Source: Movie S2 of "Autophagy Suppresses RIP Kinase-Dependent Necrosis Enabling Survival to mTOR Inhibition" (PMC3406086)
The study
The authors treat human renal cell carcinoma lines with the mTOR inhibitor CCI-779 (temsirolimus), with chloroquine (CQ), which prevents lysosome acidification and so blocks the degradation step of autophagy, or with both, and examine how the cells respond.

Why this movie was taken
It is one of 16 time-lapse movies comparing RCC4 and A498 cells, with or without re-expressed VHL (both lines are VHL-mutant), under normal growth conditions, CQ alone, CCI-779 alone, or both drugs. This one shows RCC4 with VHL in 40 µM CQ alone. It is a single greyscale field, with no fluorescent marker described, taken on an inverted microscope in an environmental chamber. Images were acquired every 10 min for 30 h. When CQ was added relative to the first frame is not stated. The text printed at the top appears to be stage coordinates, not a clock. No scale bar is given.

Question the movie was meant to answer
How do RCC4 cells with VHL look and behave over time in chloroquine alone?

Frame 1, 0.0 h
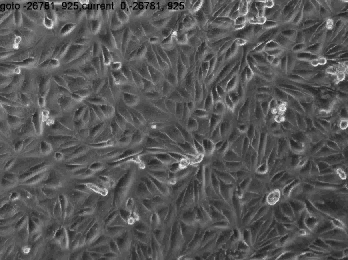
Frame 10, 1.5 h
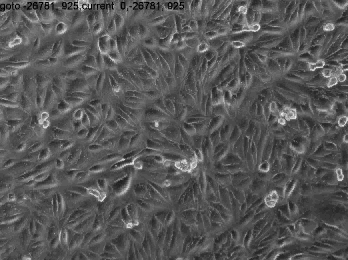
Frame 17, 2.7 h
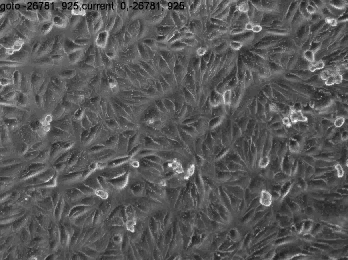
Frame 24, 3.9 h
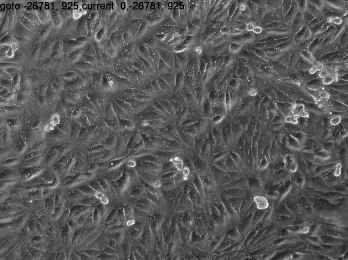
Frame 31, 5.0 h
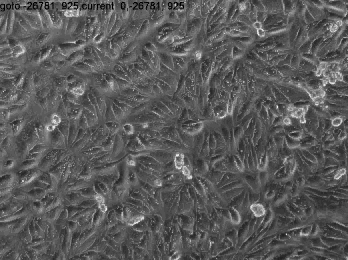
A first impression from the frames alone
One cell stays smooth and round for about 13 h, then buds, separates into two bodies, and low elongated cells replace them. Seen: an apparently continuous oval body is present at 0 h and keeps a smooth closed rim to about 13.6 h. It gains a point or bud by 14.1-15.4 h, is lumpy by 16.3-18.6 h, and is two separate small bodies by 20.3 h. By 24.8-26.5 h one is lens-shaped and flat, elongated outlines occupy the site; by 28.2 h aligned cells lie there. The notes treat the late pieces separately and favour fragmentation; joined up, the history also fits a very long mitotic arrest ending in late division or slippage. Known: ordinary mitotic rounding in cultured cells usually lasts an hour or a few. Inference: this could be the only division in the field, and a badly delayed one. The main rival is a loosely held dying cell that splits and is lost or engulfed, because the two bodies look smaller than half the original.

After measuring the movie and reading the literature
Long-rounded cell pinches unevenly, probably not dividing
One kidney-cancer cell filmed in chloroquine stays round for about 14 hours, slowly grows a bud and parts into a larger and a smaller piece; its slow, uneven split does not look like the divisions seen in an untreated movie of the same study, although no marker of chromatin or death was filmed.

The first reader's description holds for this one cell. A smooth oval body at the right edge is a single continuous object: found in every frame from 1 to 160 with no step above 4.2 pixels, in a movie without duplicated or spliced frames. It stays closed and smooth to about 13.5 h, gains a point, then a bead at about 14.8 h, and parts at 20.0-20.2 h. The pieces are unequal, about 50 and 28 square pixels. The small one loses its outline within one 10-minute frame at 24.2-24.3 h; the large one goes from ring to lens to an elongated edge between about 22.5 and 26.5 h.

Is it a long-delayed division? The decisive test, seeing chromatin, cannot be run here. Ordinary divisions in untreated RCC4 without VHL (S5) are the available yardstick. Six enlarged events round up from a flat cell, stay compact for about 20-50 minutes, and at least four of six become a pair within one or two frames. The candidate takes about six hours to pinch, and its pieces are unequal and stay round for about four hours or more.

Several results speak against leaning harder on this. The S5 events were chosen from short tracks, so they cannot exclude rare long mitoses. Size does not separate the cases: S5 bodies span 72-145 square pixels and the candidate is 75, while an S1 cell that rounded and reflattened was 58. The large piece has about the area of a half-volume daughter. No clear division was found in S2 itself among nine short tracks. Drug-arrested cells can stay in mitosis this long (PMC3006339). I put late division or slippage at about 8%.

Persistence is not special to chloroquine. Bodies tracked for 10 h or more number seven here, five in untreated S1, one in CCI-779 and eight in CQ without VHL, by automatic count including parts of clumps. An S1 body stays round or oval for about 11 h with lumps, then elongates. None of three movies repeated the full sequence.

The simplest account, inferred, is a loosely attached, ailing cell that fragments. The awkward fact is the ending: real re-spreading of a living piece (about 15%), or a neighbour's border emerging as the ring fades.

The source paper's passages found by keyword say nothing of this. Fig S1B, made from these movies, shows a confluent CQ field; Fig S3A shows faint cleaved caspase-3 in untreated and CQ cells alike. One real but probably ordinary cell.

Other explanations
1. Living rounded cell that sheds a large fragment and re-attaches (about 15%). For: continuous ring-lens-tail sequence f136-160. Against: the edge may be a neighbour's border emerging as the ring fades; parallel edges appear beside it from about f165. Test needed: membrane label; not available. 2. Very long mitotic arrest with late division or slippage (about 8%). For: 14 h of smooth rounding, then two bodies, one perhaps flattening; large piece 44-52 px2 versus 47 expected for a half-volume daughter of a 75 px2 sphere. Size does not exclude it. Against: partner only about 28 px2, pinching about 6 h, pieces stay round about 4 h or more after parting, chloroquine is not a spindle poison (established knowledge). Mitotic entry is unseen since it is already round at f1. Slippage alone would not give two cells. Test needed: histone reporter; not available. 3. Two stuck bodies from the start (about 4%). Against: one smooth oval for 80 frames and the bead grows from a point. 4. Tracking or video artefact (about 1%): against, checks.

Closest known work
PMC3006339 (opened by passages): phase-contrast timing under a kinesin-5 inhibitor; mean arrest to slippage with caspases blocked HeLa 28.4, MDA-MB-435S 30.4, MCF7 12.4, A549 18.6 h. Same: rounding can last this long in mitosis. Differs: anti-mitotic drug, known mitotic entry, other lines. PMC5655817 (opened by passages): review of anastasis; shrinkage, blebbing and apoptotic bodies, with recovery of near-normal shape after the toxin is removed. Same: a blebbing rounded cell can recover. Differs: needs stress removal and caspase proof. PMC12877012 (abstract only): recovery from rounding and blebbing in 661W cells. PMC5712531 (abstract only): epithelial and other non-professional phagocytes engulf apoptotic cells. Searches for chloroquine with mitotic arrest or division gave no matching report. Left as new: only one unconfirmed cell history in chloroquine; no new phenomenon is established.

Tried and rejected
Identity swap: rejected by frame-by-frame view and tracking. Stage jump or duplicated frames: rejected. Persistence of round bodies being specific to chloroquine: rejected, S1 and S3 have them. Body size as an argument against mitosis: dropped, because S5 mitotic bodies overlap it (72-145 px2) and an S1 cell that rounded for about 2.5-3 h and reflattened measured 58 px2. First cross-movie tracker returned no output and was rewritten. Two longest S1 tracks were digits of the printed clock and were removed. Short tracks in S1, S6 and S2 gave mostly ambiguous events, so S5 served as the positive control.

